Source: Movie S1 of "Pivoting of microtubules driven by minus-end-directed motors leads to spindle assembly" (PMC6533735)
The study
The authors cool living Schizosaccharomyces pombe cells in metaphase to about 1 °C to take the spindle apart, leaving the two spindle pole bodies (SPBs) often more than 1 µm apart. They then rewarm the cells and film the microtubules. They combine this assay with mutants, labelled proteins and a physical model to study how bundles of antiparallel microtubules form between the poles.

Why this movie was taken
It is the example of the assay in a wild-type cell (strain KI061), returned to 24 °C. Microtubules carry GFP-tubulin and SPBs carry Sid4-GFP, so both appear in the same single grey channel. One panel, spinning disk confocal, maximum-intensity projections; the methods give 13 sections 0.5 µm apart, every 2 s for the main recordings. Objects that overlap in projection may be separated in depth. The clock is min:s; the caption defines time 0 both as the start of microtubule growth and as the rise to 24 °C. The first frame has no clock; the last reads 02:30. Scale bar 1 µm.

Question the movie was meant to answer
After rewarming, how do microtubules from the two SPBs behave over time, and what arrangement, if any, do they reach between the poles?

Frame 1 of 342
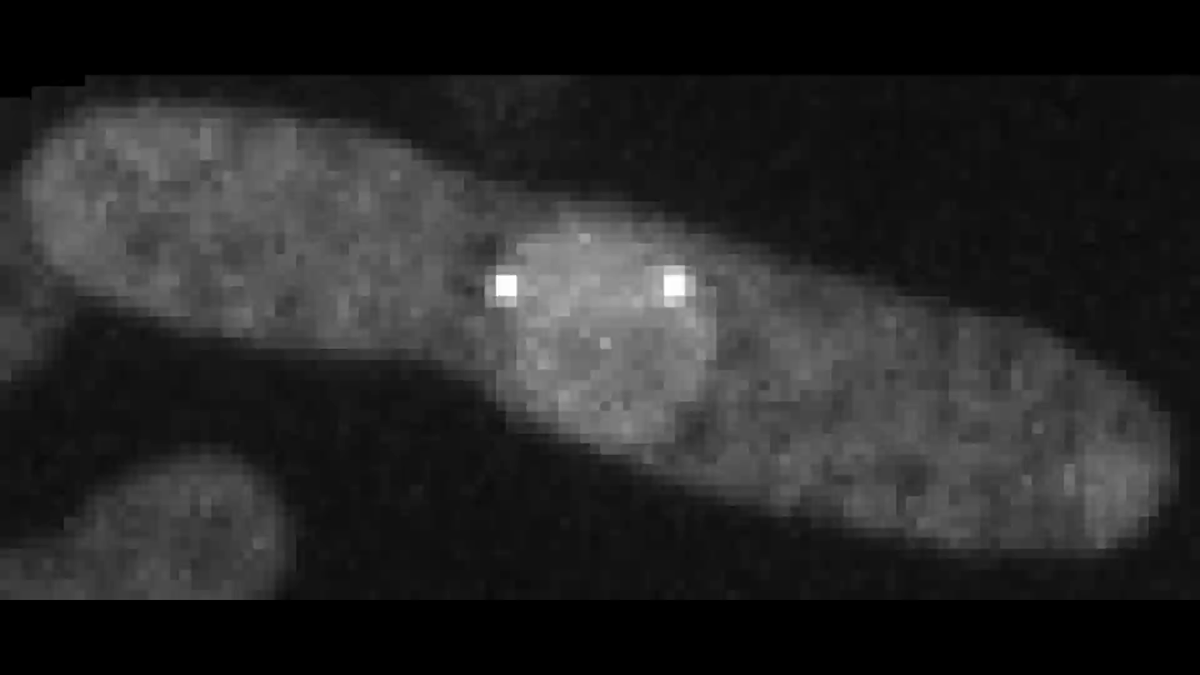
This fission yeast cell is in metaphase with its spindle dismantled, so its two spindle poles remain but no visible microtubules join them. Fission yeast divides by closed mitosis: the nuclear envelope persists, and the SPBs, set into it, nucleate microtubules inside the nucleus. Normally some microtubules attach to kinetochores, while others from opposite poles overlap antiparallel, where crosslinkers such as Ase1 and kinesin motors make a bundle that holds the poles apart. Cooling to about 1 °C depolymerises these polymers, and rewarming asks how microtubules from separated poles find each other again.

Here the two SPBs, marked by Sid4-GFP, sit as compact spots at the nuclear edge, on either side of the nucleus. They are probably about 2 µm apart, judging from the usual size of a yeast nucleus. The nucleoplasm glows diffusely above the cytoplasm, as expected when unpolymerised GFP-tubulin concentrates in the mitotic nucleus, leaving a pool of subunits ready for regrowth. No filament crosses the nucleus or runs through the cytoplasm. Because tubulin and Sid4 share one channel, very short microtubule stubs could be hidden within the SPB spots. The faint specks elsewhere in the nucleus are too close to noise to identify as microtubules.

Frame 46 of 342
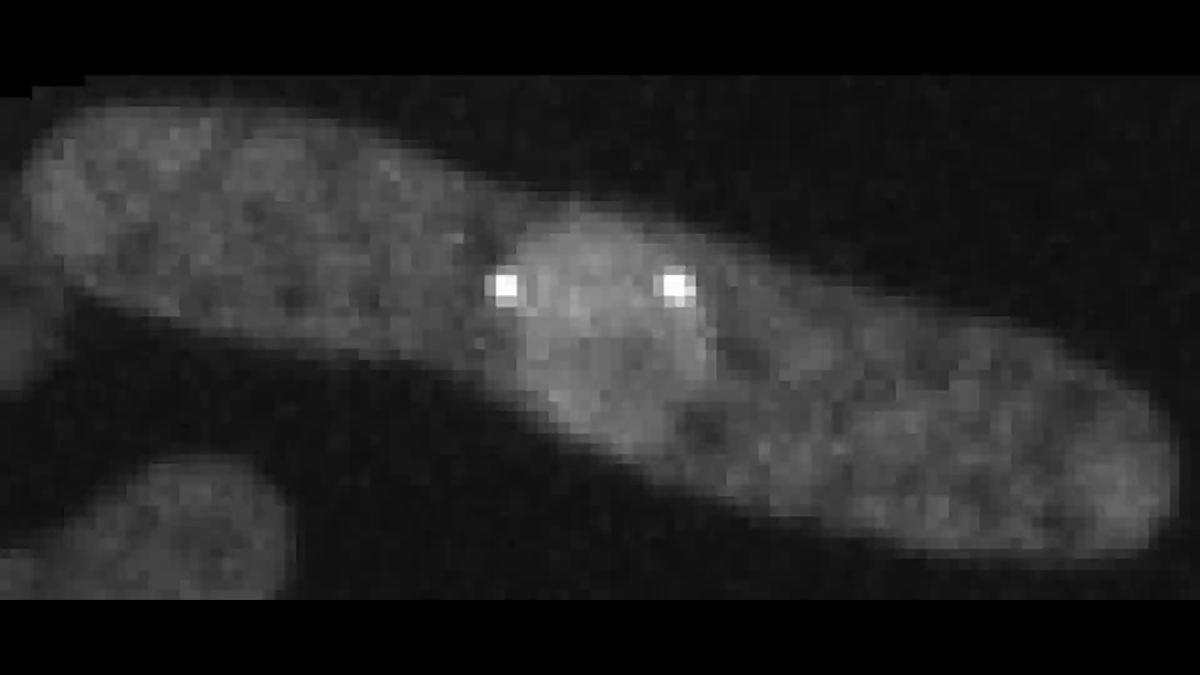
The spindle stays dismantled through this interval. Both SPBs remain compact, hold their spacing, and have no resolvable microtubule growing from either one, while the nucleoplasm keeps its diffuse GFP-tubulin glow. Subunits are therefore present, but polymerisation is not visibly under way. The likely reason is that the cell is still cold or only starting to warm: low temperature shifts the balance towards free tubulin dimers, and no clock has appeared yet to mark time 0.

The steady spacing also shows that the SPBs do not collapse together when no visible bundle props them apart. They are probably held in place by their insertion in the nuclear envelope, with little force acting on them while microtubules are missing.

The SPB on the right looks marginally broader at the end, and the nuclear rim beneath it slightly brighter. This could be a first short microtubule, but it is too close to the frame-to-frame flicker to count as regrowth.

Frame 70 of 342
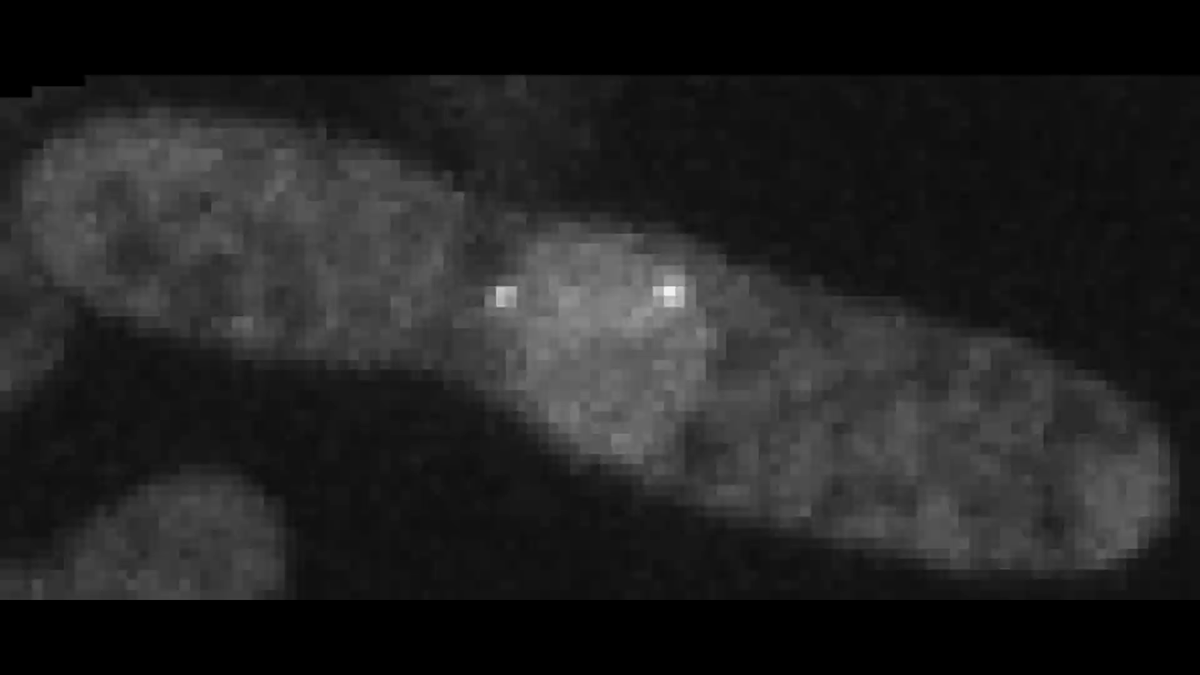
The spindle has still not regrown, and the nucleus keeps its diffuse GFP-tubulin pool with no lasting filament. The possible stub beneath the right-hand SPB in the last note does not develop into a microtubule, which favours flicker. A faint streak now slopes from that SPB into the nucleus, but it appears only at the end and is barely above the nucleoplasm, so it is at most a candidate for first growth.

The SPBs themselves are probably unchanged. Both dim, return to nearly full brightness within this interval, then dim again at the end, the left one most, while their spacing barely changes. Steadily shrinking microtubule stubs or bleaching of stably bound Sid4-GFP would not reverse like this, so the cell is most likely moving in and out of focus; it also shifts sideways, and haze from outside it appears at the end. Nucleoplasm and cytoplasm fade more slowly and together, as mild bleaching would produce. The steady spacing continues to suggest that the nuclear envelope holds the poles without a visible bundle.

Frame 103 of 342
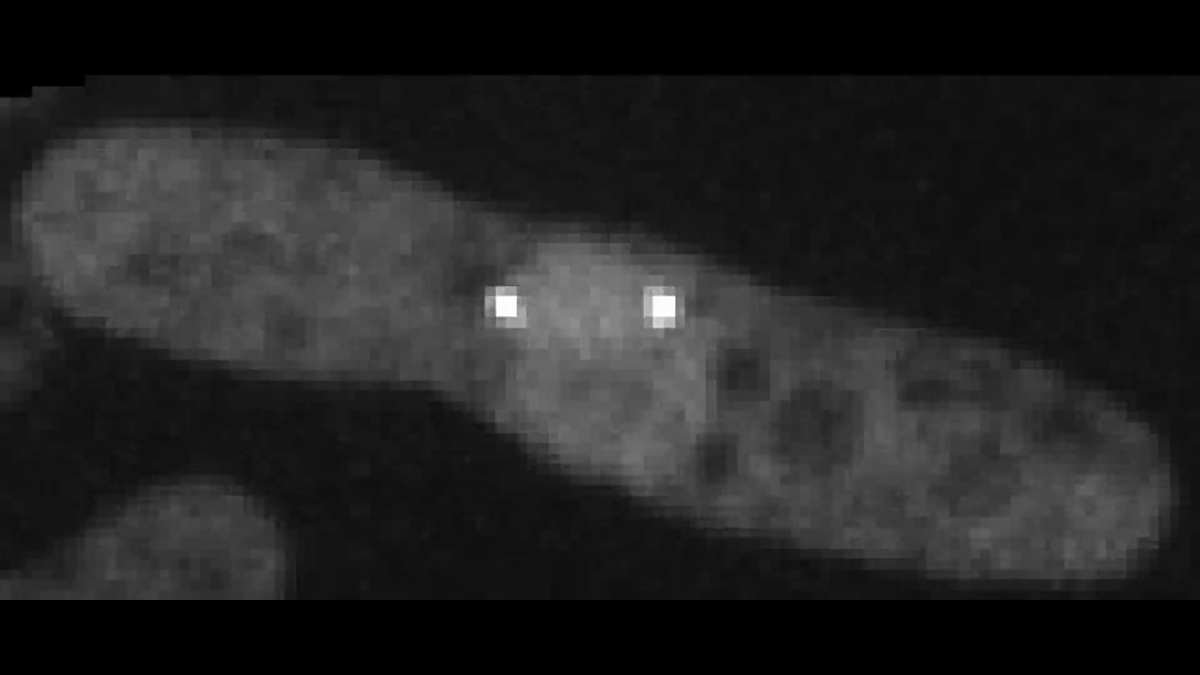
The spindle remains dismantled: both SPBs are intact, but neither has a lasting microtubule, and the tubulin pool still fills the nucleus. The faint streak proposed in the last note does not persist, so it was not the start of regrowth.

The SPBs recover their brightness, then both almost vanish together at a single time point and return at the next at nearly the same sites, while the nucleus stays visible. A stable SPB would not come apart and rebuild that way, so the poles probably slipped out of focus again.

The SPBs end about 6% closer together, mainly because the right-hand one sits further inward. With no bundle between them, small drift of the envelope-anchored poles or a tilt in depth is more likely than a pulling force. The dimmer nuclear region away from the SPBs may be the nucleolus, partly excluding tubulin.

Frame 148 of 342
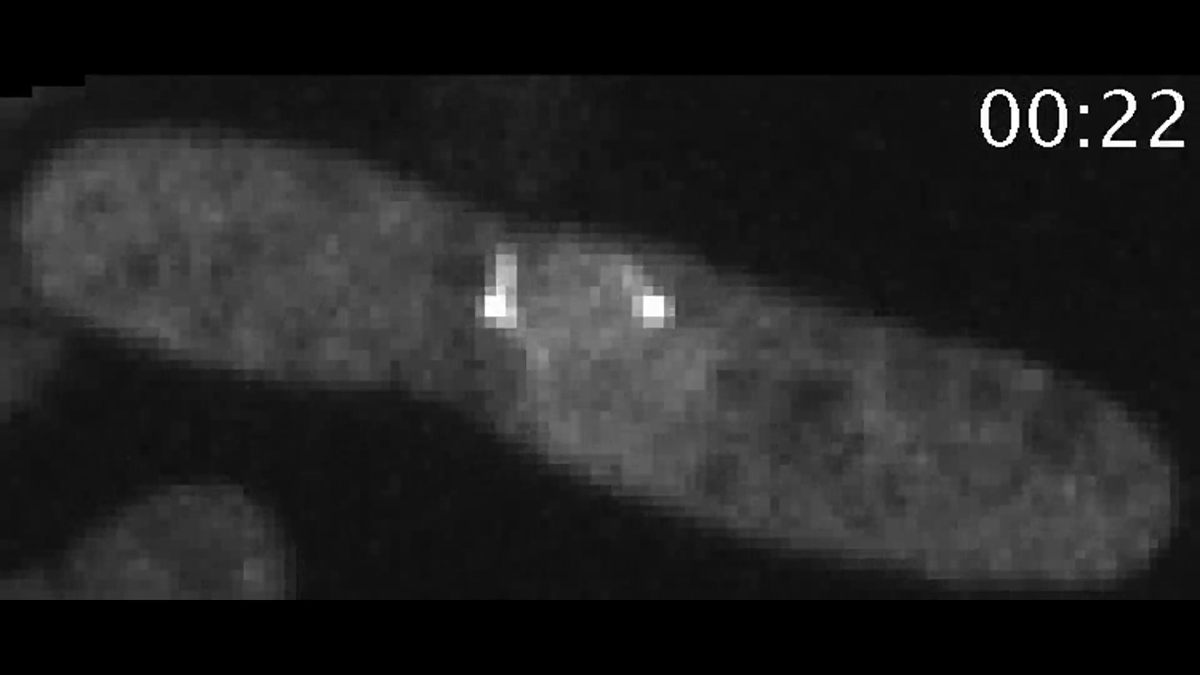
The warmed cell has begun to rebuild its spindle: both SPBs nucleate microtubules almost at once, so the poles stayed competent in the cold and could draw on the nuclear tubulin pool. The right SPB shows it first, with a stub already clear at 00:00; the left follows within about 4 s, supporting the earlier reading that growth was waiting for warmth. The left SPB soon carries the brighter rod, which lengthens until about 00:14, then changes little in projected length, perhaps because growth pauses, its tip meets the nuclear envelope or it tilts in depth. The right SPB's filament is fainter by then, probably with fewer microtubules.

The filaments also change angle. The left rod leans towards the other pole at 00:06 but stands nearly across the pole-to-pole line by about 00:14. The right filament first tips towards the other pole by 00:06, then steepens again by 00:18. Pivoting about the SPB, as described elsewhere in fission yeast [PMC4863148], is the likely explanation, though replacement by a new microtubule is possible. The left SPB carries a second, faint strand from about 00:02, sloping into the nucleus away from the rod, so one pole sends microtubules in more than one direction. No filament joins the poles, and their spacing changes little.

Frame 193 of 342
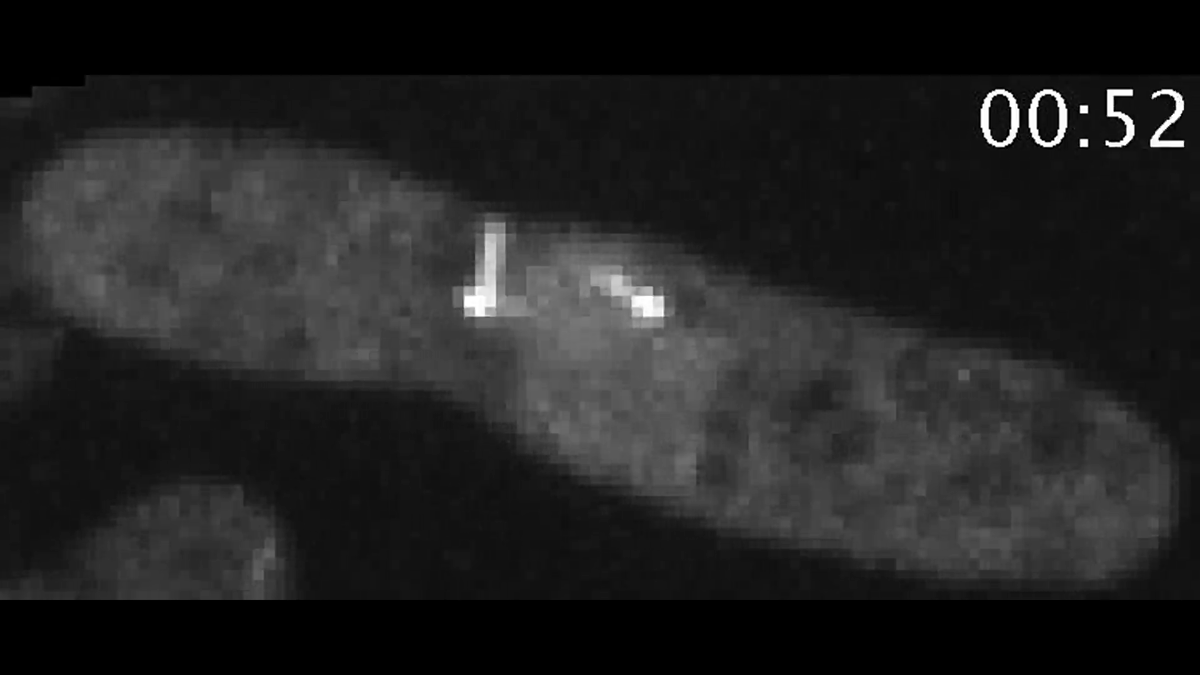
The microtubules from both SPBs are now sweeping through the nucleus and growing, but the poles remain unjoined. The right SPB's filament stays anchored at its base while its angle falls from about 45-50° to under 30° from the pole-to-pole line; it also lengthens by roughly 40% and ends brighter, so it is both searching and extending. The left SPB's faint strand first slopes away from the other filament at about 45°, then swings by 00:52 to point roughly at the right pole, looking shorter in projection. Such progressive turning favours pivoting about the SPB over replacement by new microtubules. Thermal motion probably drives it, as inferred for other fission yeast spindles [PMC4863148], letting even short microtubules search a wide angle; pulling by an unseen contact is less likely, as no filament visibly bridges the gap.

The left SPB's bright rod stays nearly across the pole-to-pole line and lengthens by about a third, so its earlier plateau was not a final length. It is probably several parallel microtubules, whose stiffness or contact with the nuclear envelope may limit pivoting. Both SPBs shift a little in the same direction, so this is more likely movement of the nucleus than the poles being pushed apart.

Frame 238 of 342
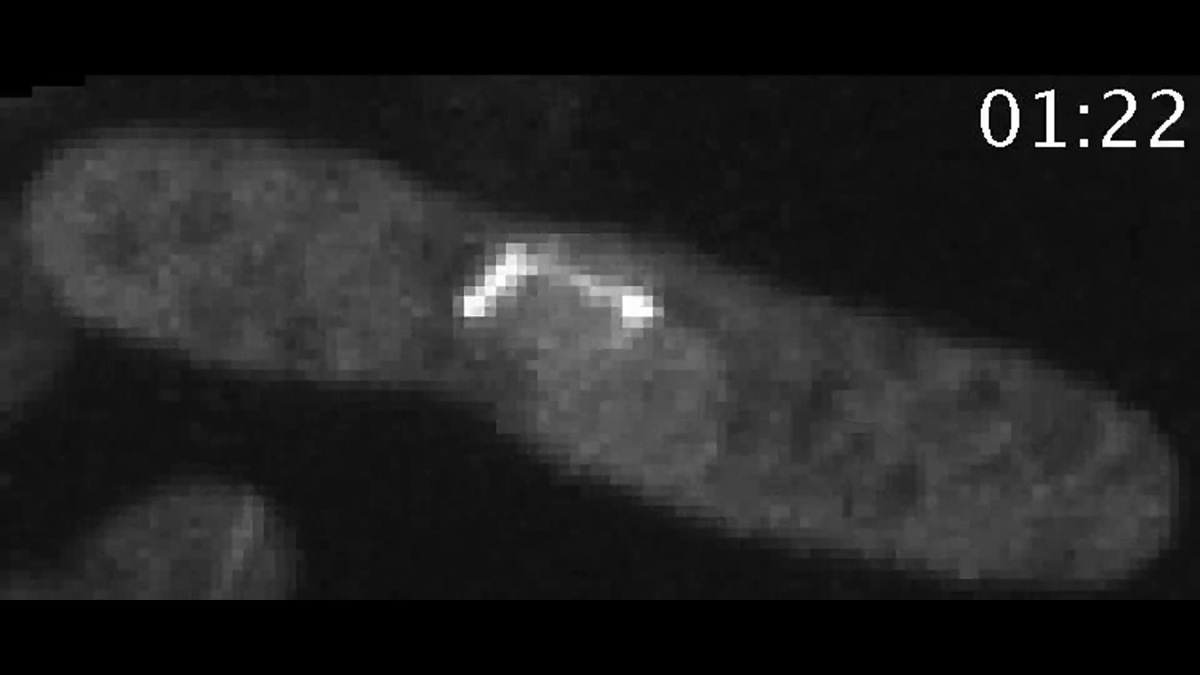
The microtubules from the two SPBs have now met, at least in projection, giving the first apparent link between the poles. The left SPB's bright rod turns inward from about 01:04, so its earlier sideways stance was not a fixed constraint. The right SPB's filament lengthens but stays separate until 01:16; at 01:18 the gap fills and the link is then present at every time point to 01:22. Because the turn starts before any visible contact between the poles' filaments, pivoting fits better than pulling from the opposite pole, while growth of the right filament probably closes the gap, although a tilt in depth could also lengthen it.

The left SPB's faint strand swings past the direction of the right pole at about 01:00, leans up towards the rod at 01:02 to 01:04, and is lost at 01:06, just as the rod brightens and tips inward. It probably joined the rod as a parallel bundle, which could itself have helped to turn it; shrinkage is less likely.

The link is sharply bent, at about 115°, so the filaments meet obliquely and do not yet lie along one another. Crosslinkers could hold such a contact; kinesin-5 Cut7, whose tetramers bridge antiparallel microtubules [PMC7290485], is a candidate as well as Ase1. A crossing at different depths remains possible. The right SPB gains a faint second stub, suggesting continued nucleation. Pole spacing barely changes.

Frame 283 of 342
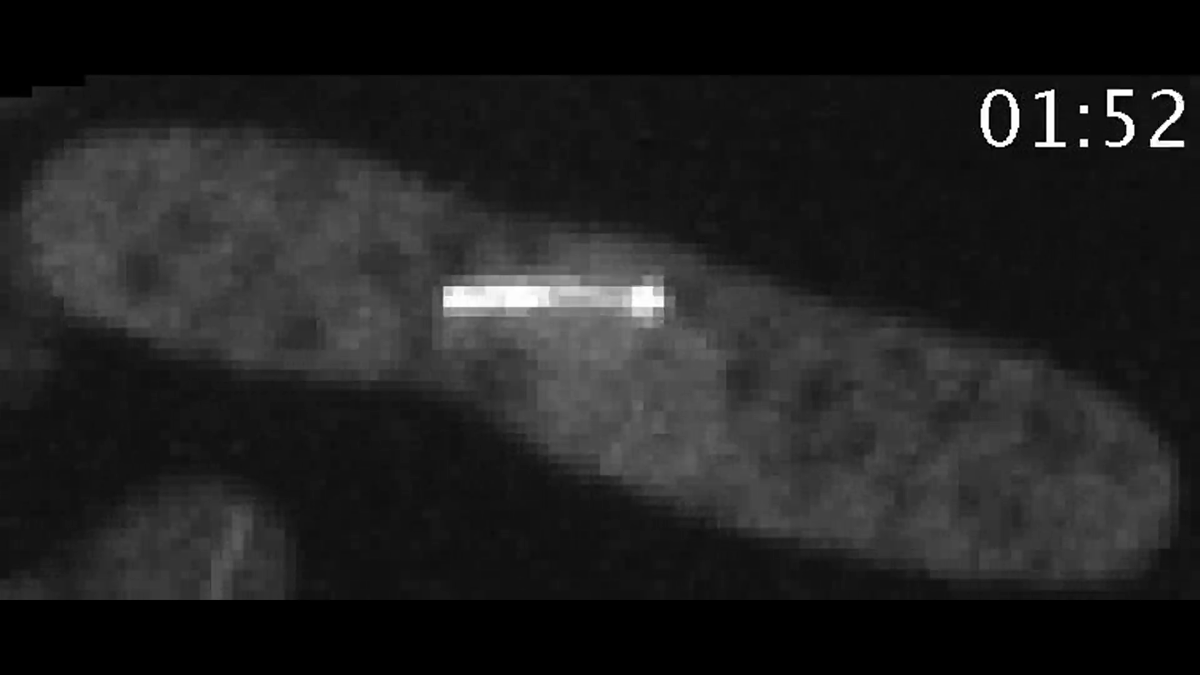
The two sets of microtubules have now swung into one straight, apparently antiparallel bundle joining the SPBs. Their junction stays weak but unbroken until about 01:30, so the first link was probably tenuous, then strengthens from 01:32 as the angle opens. The bend opens fastest until about 01:40, passing through a shallow arch, and the line stays straight. This coordinated turning favours a true contact over the crossing at different depths considered earlier. Crosslinkers probably extend an overlap and draw the filaments parallel. None is labelled here, but in this study's Cut7-GFP cell Cut7 sits on the filaments as they meet and the link likewise passes from arch to straight line. Ase1 or CLASP may contribute: work on metaphase spindles disagrees on how much Ase1 is present before anaphase [PMC5442317, PMC6826280].

The SPBs move apart by roughly 15% while the bend opens, mostly through outward movement of the left one, then hold steady by about 01:38. The length measured along the bent link hardly changes, so straightening of a stiff link is enough to push the poles apart; neither net elongation nor motor sliding is needed, though a change of tilt could contribute. The bundle's brighter left half contains more microtubules, but the overlap's limits cannot be resolved. The right SPB's second stub lengthens, then is lost by 01:52, perhaps by shrinking or joining the bundle.

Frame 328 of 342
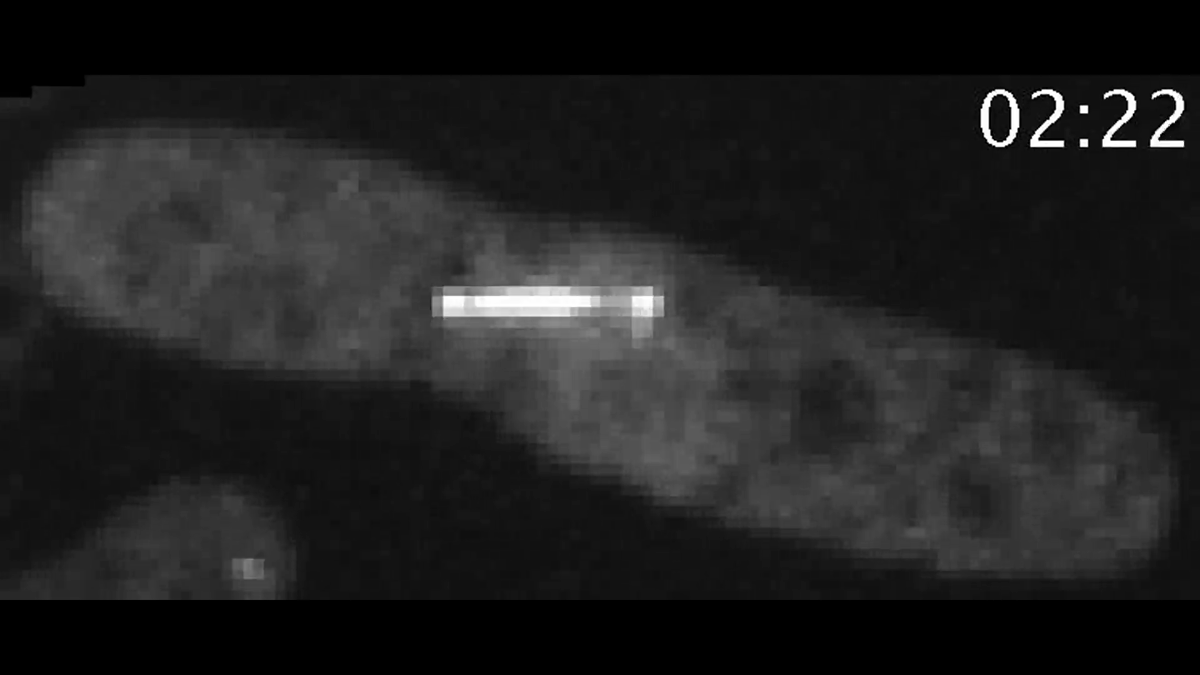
The bundle is now being reinforced while it holds the two SPBs at a nearly fixed distance. Its bright portion, rooted at the left SPB, grows from about half of the pole-to-pole length at 01:52 to about 60% by 01:58, pauses, then creeps to nearly two thirds by 02:22. The left SPB's microtubules are probably polymerising along the right SPB's thinner filament, lengthening the antiparallel overlap and giving crosslinkers such as kinesin-5 Cut7, Ase1 or CLASP more sites to bind. Motor sliding alone explains this poorly, because the poles barely separate; recruitment of additional microtubules remains possible.

The line stays straight apart from slight tilting, so the aligned arrangement is stable and not a passing encounter. The steady spacing resembles a metaphase spindle with balanced forces rather than anaphase elongation. A faint stub below the right SPB at 02:22 may be new nucleation, but it is too brief to confirm.

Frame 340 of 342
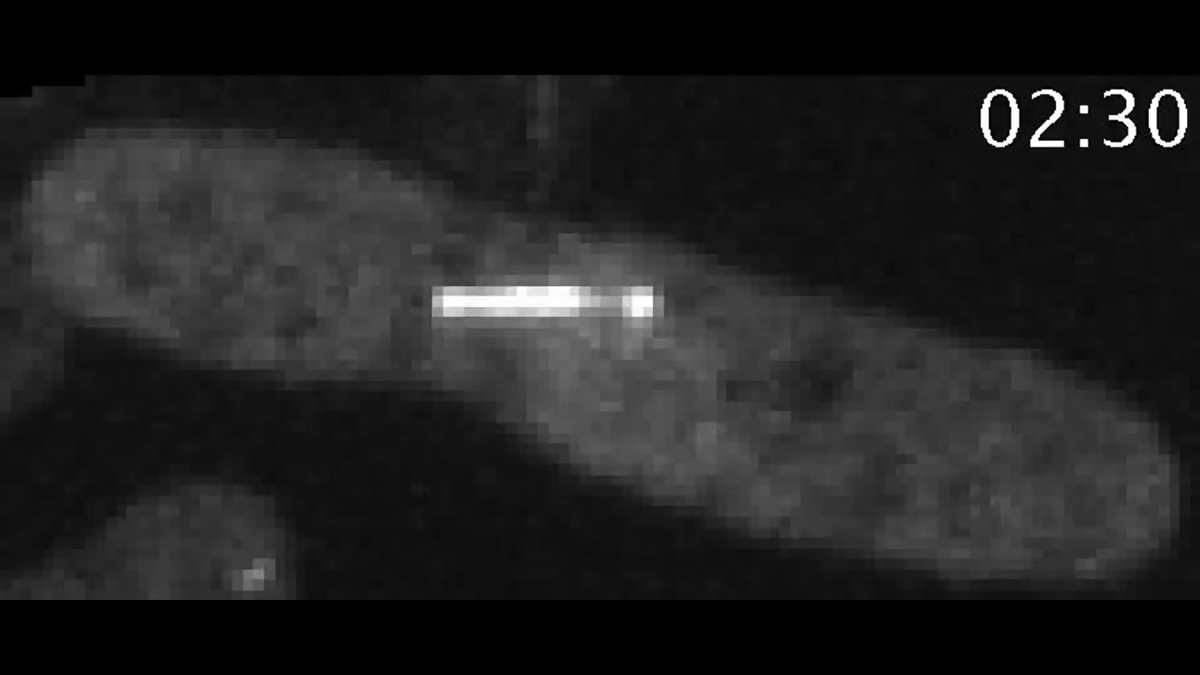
The bundle holds steady over these last eight seconds, keeping the two SPBs at a constant distance along a straight line. Its bright portion from the left SPB stops advancing and ends at about two thirds of the pole-to-pole length; the slight shortening at 02:30 is too small to establish shrinkage. The earlier lengthening has probably paused, as crosslinkers such as kinesin-5 Cut7, Ase1 or CLASP stabilise an existing overlap while growth and loss at the microtubule tips roughly balance. The thinner stretch next to the right SPB still links the poles, presumably with fewer microtubules.

The faint stub below the right SPB comes and goes, and is clearest at 02:28. Its return at the same base strengthens the case for a short nucleated microtubule that pivots or changes length, although focus could contribute.

Over two and a half minutes, then, microtubules from separate poles grew, swung, met obliquely and aligned into an apparently antiparallel bundle. Its polarity and crosslinkers remain inferred, and there is no anaphase-like elongation.

